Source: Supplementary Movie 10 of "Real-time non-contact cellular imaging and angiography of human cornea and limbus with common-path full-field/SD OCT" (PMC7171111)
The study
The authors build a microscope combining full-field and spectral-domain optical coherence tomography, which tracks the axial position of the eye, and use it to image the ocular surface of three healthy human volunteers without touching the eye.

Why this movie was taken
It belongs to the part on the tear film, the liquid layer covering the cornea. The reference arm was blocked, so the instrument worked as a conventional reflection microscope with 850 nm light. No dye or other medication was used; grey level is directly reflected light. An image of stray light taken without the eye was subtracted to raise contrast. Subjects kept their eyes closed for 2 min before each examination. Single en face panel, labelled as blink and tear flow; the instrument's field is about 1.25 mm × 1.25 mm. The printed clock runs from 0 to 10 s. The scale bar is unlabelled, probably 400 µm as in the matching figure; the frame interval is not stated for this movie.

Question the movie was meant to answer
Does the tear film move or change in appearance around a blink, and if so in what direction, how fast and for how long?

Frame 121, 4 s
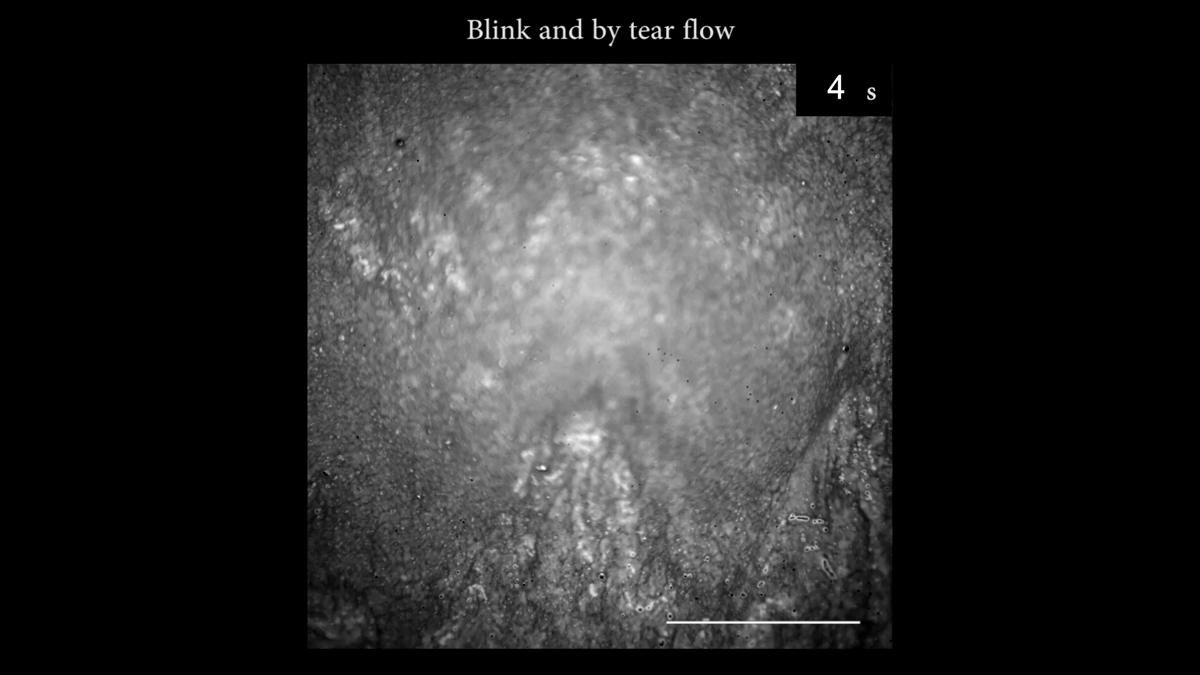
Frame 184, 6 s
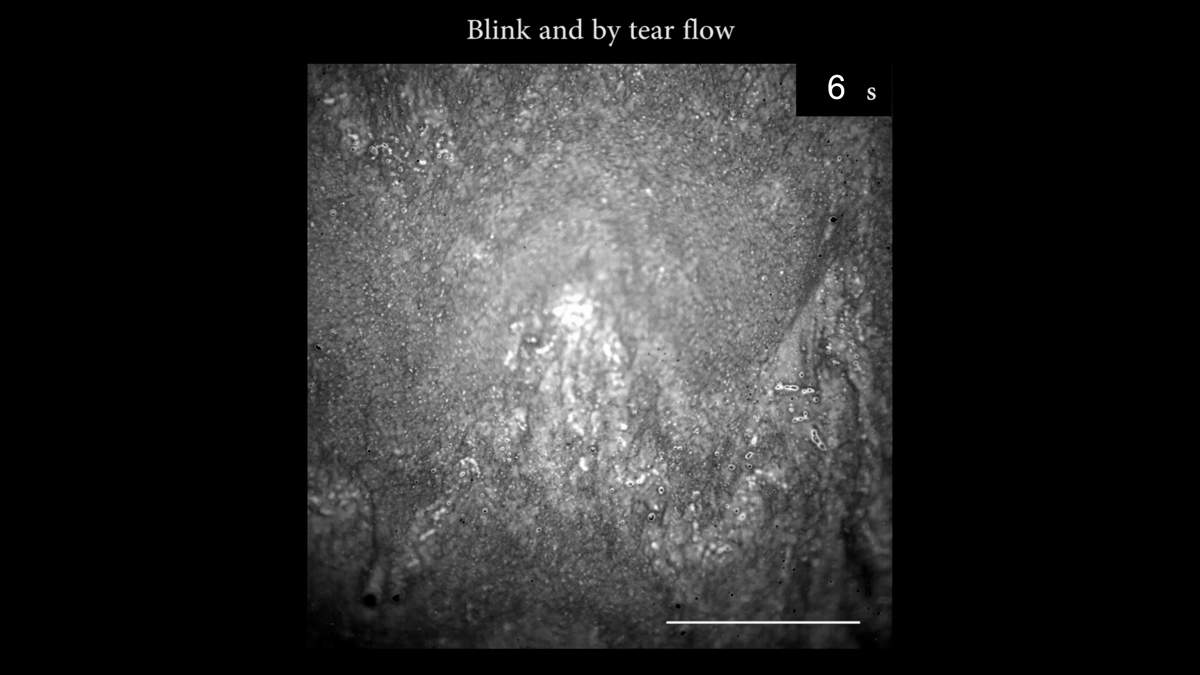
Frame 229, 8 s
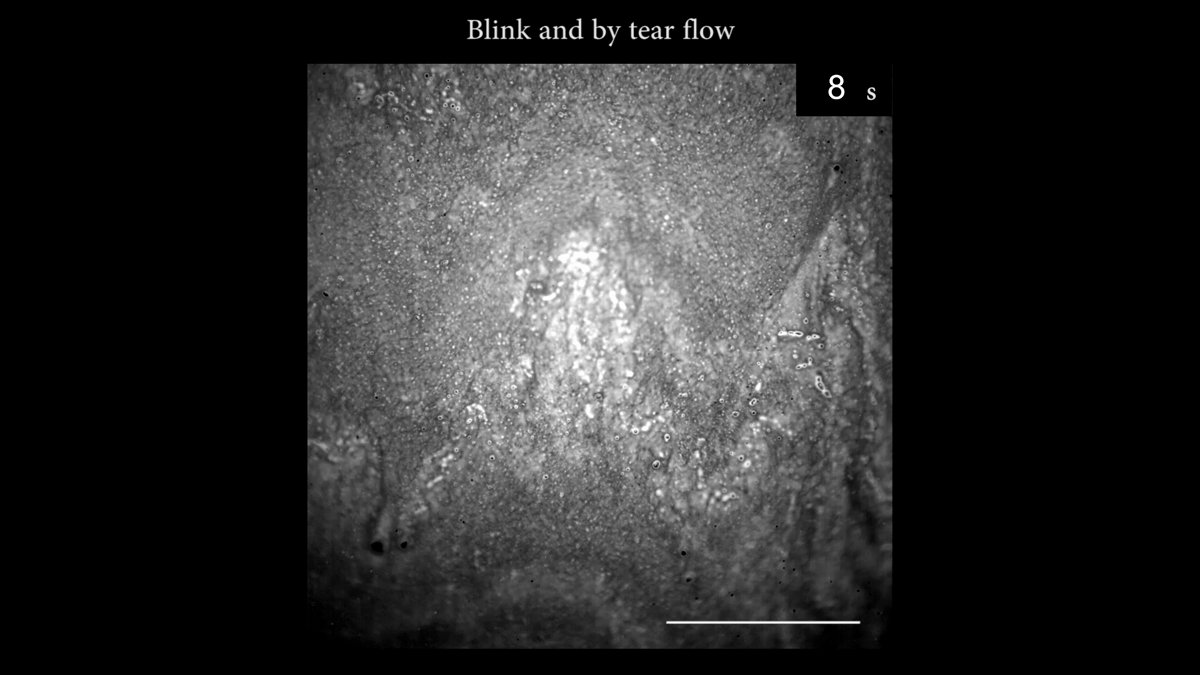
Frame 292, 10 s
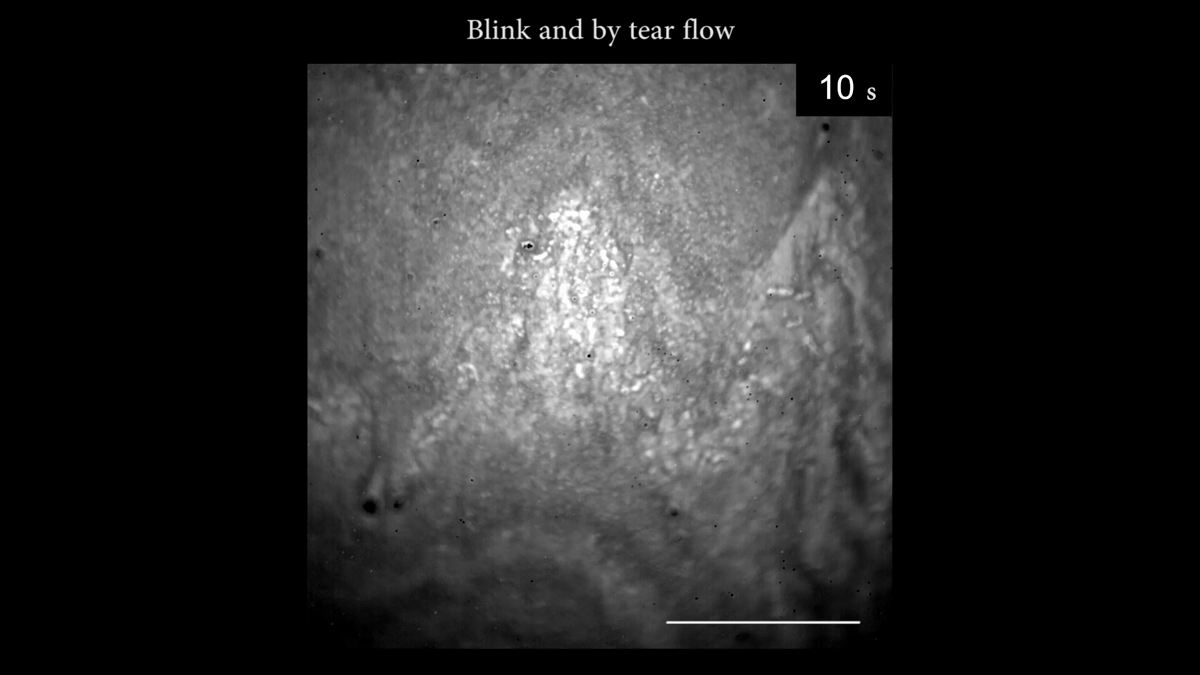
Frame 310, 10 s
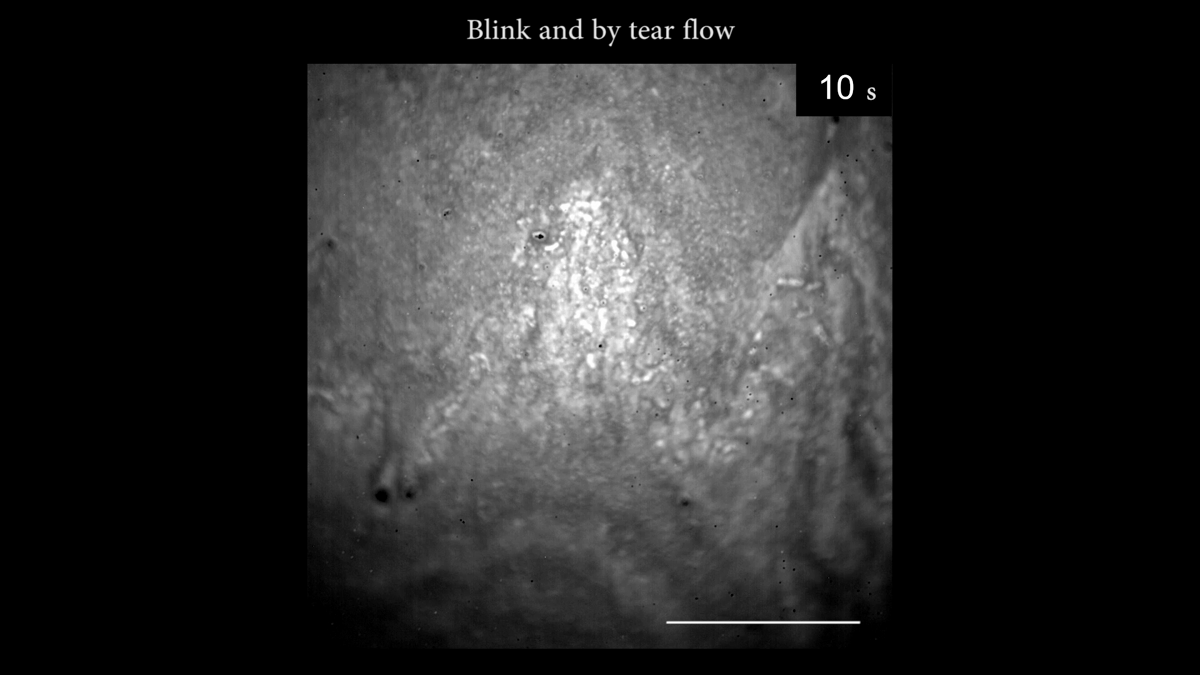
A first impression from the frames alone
The blink's deformation is locked in by about 4-6 s while the film still creeps upward. Frames: judged by eye from the close-ups, the vector from the small dark dot to the upper member of the lower dark pair is about 15% shorter vertically and about 20% wider at 6 s than before the blink. It is indistinguishable at frames 184, 229 and 310. The nearer dot-to-ring vector is already fixed at frame 142. The film nevertheless rises by roughly 0.2 mm more between 6 and 10 s. Inference: the late creep relieves none of the residual strain. The lipid sheet may recover much of its shape quickly and then hold a set, like a viscoelastic or yielding solid. Alternatively, the late motion may be pure translation by eye drift. Either way, the tail differs in kind from the spreading phase.

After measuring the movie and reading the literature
Tear film mostly keeps its blink-imposed rearrangement
In one blink of one eye, the new arrangement of particles in the tear film mostly persisted while the film crept upward from 6 to 10 s, although small local changes suggest that it was not completely frozen.

This rests on one blink in one eye, with no second blink and no layer fixed to the eye. Eye drift and film flow therefore cannot be separated in the translation, and no rheology is tested. Movie 11, the only other movie opened, is too short for the 4-10 s tail.

When the lid sweeps across the eye it drags the tear film, and the same particles can be compared before and after. The first reader proposed a deformation locked in by 4-6 s while the film still creeps upward. The main part holds. The dot-to-lower vector is 22% wider and 14% shorter after the blink and stays within about 2 px from 6 to 10 s by two trackers. Six landmarks give the same finite strain at 6 s (6 frames) and near 9 s (2 frames). Meanwhile the film rises about 0.21 mm.

'Locked' in the strict sense is not supported. Of the two vectors named, the dot-to-ring one changes after frame 142, narrowing by about 2 px and lengthening by 1 px between 6 and 10 s. Regional strain reaches about 3% in the lower centre and near zero just above it. The dot-to-lower vector was a poor gauge, because horizontal contraction and shear nearly cancel along it.

Several measurements go against reading this as real strain. Around 3 s an eye jump produces the same strain and reverses it. Subtracting it leaves about half of the 6-10 s change, with a course that falls before it rises. In one defocused step the artefact per pixel nearly equals the tail in the lower band. Later frame-to-frame jitter does not show the same slope, so the correction is itself uncertain. An unexplained 0.011 change occurs before the blink.

What survives best is a local rise between frames 223 and 256 with only 4 px of vertical shift, one pair of frames chosen afterwards, and one dark pair widening from 26.3 to 27.3 px. In Fig. 7c-f I measure that pair by eye at about 58, 62, 64 and 68 µm at 10, 20, 30 and 55 s, although the text calls particles static. It moves away from its pre-blink spacing, so for this pair elastic recovery is not the explanation.

The best reading is a large set that a viscous film simply keeps (90%), probably with slow uneven flow (65%). A yielding or solid film is neither required nor excluded. Slow upward and horizontal motion is already known (PMC13315710), and meibum in vitro relaxes over seconds and tens of seconds (PMC6121396). What is left as new is the comparison with the pre-blink layout. Tracking pair distances through the unpublished 10-55 s frames would test it.

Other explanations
1. Film locked, tail motion from eye or head drift: explains the six landmarks and the strain that reverses with the eye jump. Against: dot-ring, dark pair, and frames 223-256. About 25%. Drift may supply part of the upward translation in any case.
2. Film-wide elastic recovery at the translation rate: raw strain follows displacement (r 0.91), and dot-ring and some horizontal components move toward pre-blink. Against: finite strain unchanged, vertical components not recovered, dark pair moving away from its pre-blink spacing, and an artefact that inflates the correlation. About 5%.
3. Strain signal wholly optical (field position, corneal curvature, defocus): accounts for about half film-wide, and on the worst step for most of the lower band. Against: pair widening in the published 10-55 s panels. About 25-30% for the strain signal; it overlaps rival 1.
4. Wrong particle identities: right dark dot and lower dot match well (NCC 0.74, 0.60); dot and ring poorly (0.36, 0.46). The paper itself pairs the large dark particles (Fig. 7b,c). About 10% for the dot.

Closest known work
Nearest: PMC13315710 (opened passages), a review of post-blink film velocity; cites King-Smith 2009 for upward movement mostly stabilised by about 2 s, then slower steady upward and considerable horizontal motion, and notes that velocity depends on height and that eye and head movement may explain a film that never stabilises. Same: slow tail, non-uniform motion, the drift caveat. Left as new: comparing particle layout with the pre-blink layout and following the residual.
PMC6121396 (opened passages): human meibum in vitro, relaxation 0.8-3.3 s and 33-43 s plus an elastic plateau; dilatational stress in a trough, not in-eye strain.
PMC6678947 (opened passages): at least two relaxation processes in tear-lipid films, in vitro.
PMC13179590 (opened passages): Marangoni-driven tangential flow inferred from thickness.
PMC12475124 (opened passages): lipid spread time and grade only.
King-Smith 2009 and Yokoi 2008 not opened; known through the review or not at all in detail.

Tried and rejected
- Isotropic strain: rejected because magnification varies with focus.
- First reading, that strain relaxes in step with translation: weakened by the eye-jump and pre-blink controls.
- A single affine for the pre-to-post change: 8 px rms, so only a coarse measure.
- Pre-to-post patch matching: low correlation at dot and ring.
- Movie 11 as a replicate: too short and poorly tracked early.
- Dot-ring value: depends by about 2 px on how the ring centre is defined, so only changes are used. The film-wide affine predicts almost no dot-ring change; the change rests on local matching.
- Frame-to-frame regression after frame 145 finds no significant position slope of the eye-jump sign (7.8e-5±4.2e-5 per px, opposite sign), so the artefact correction itself is uncertain.

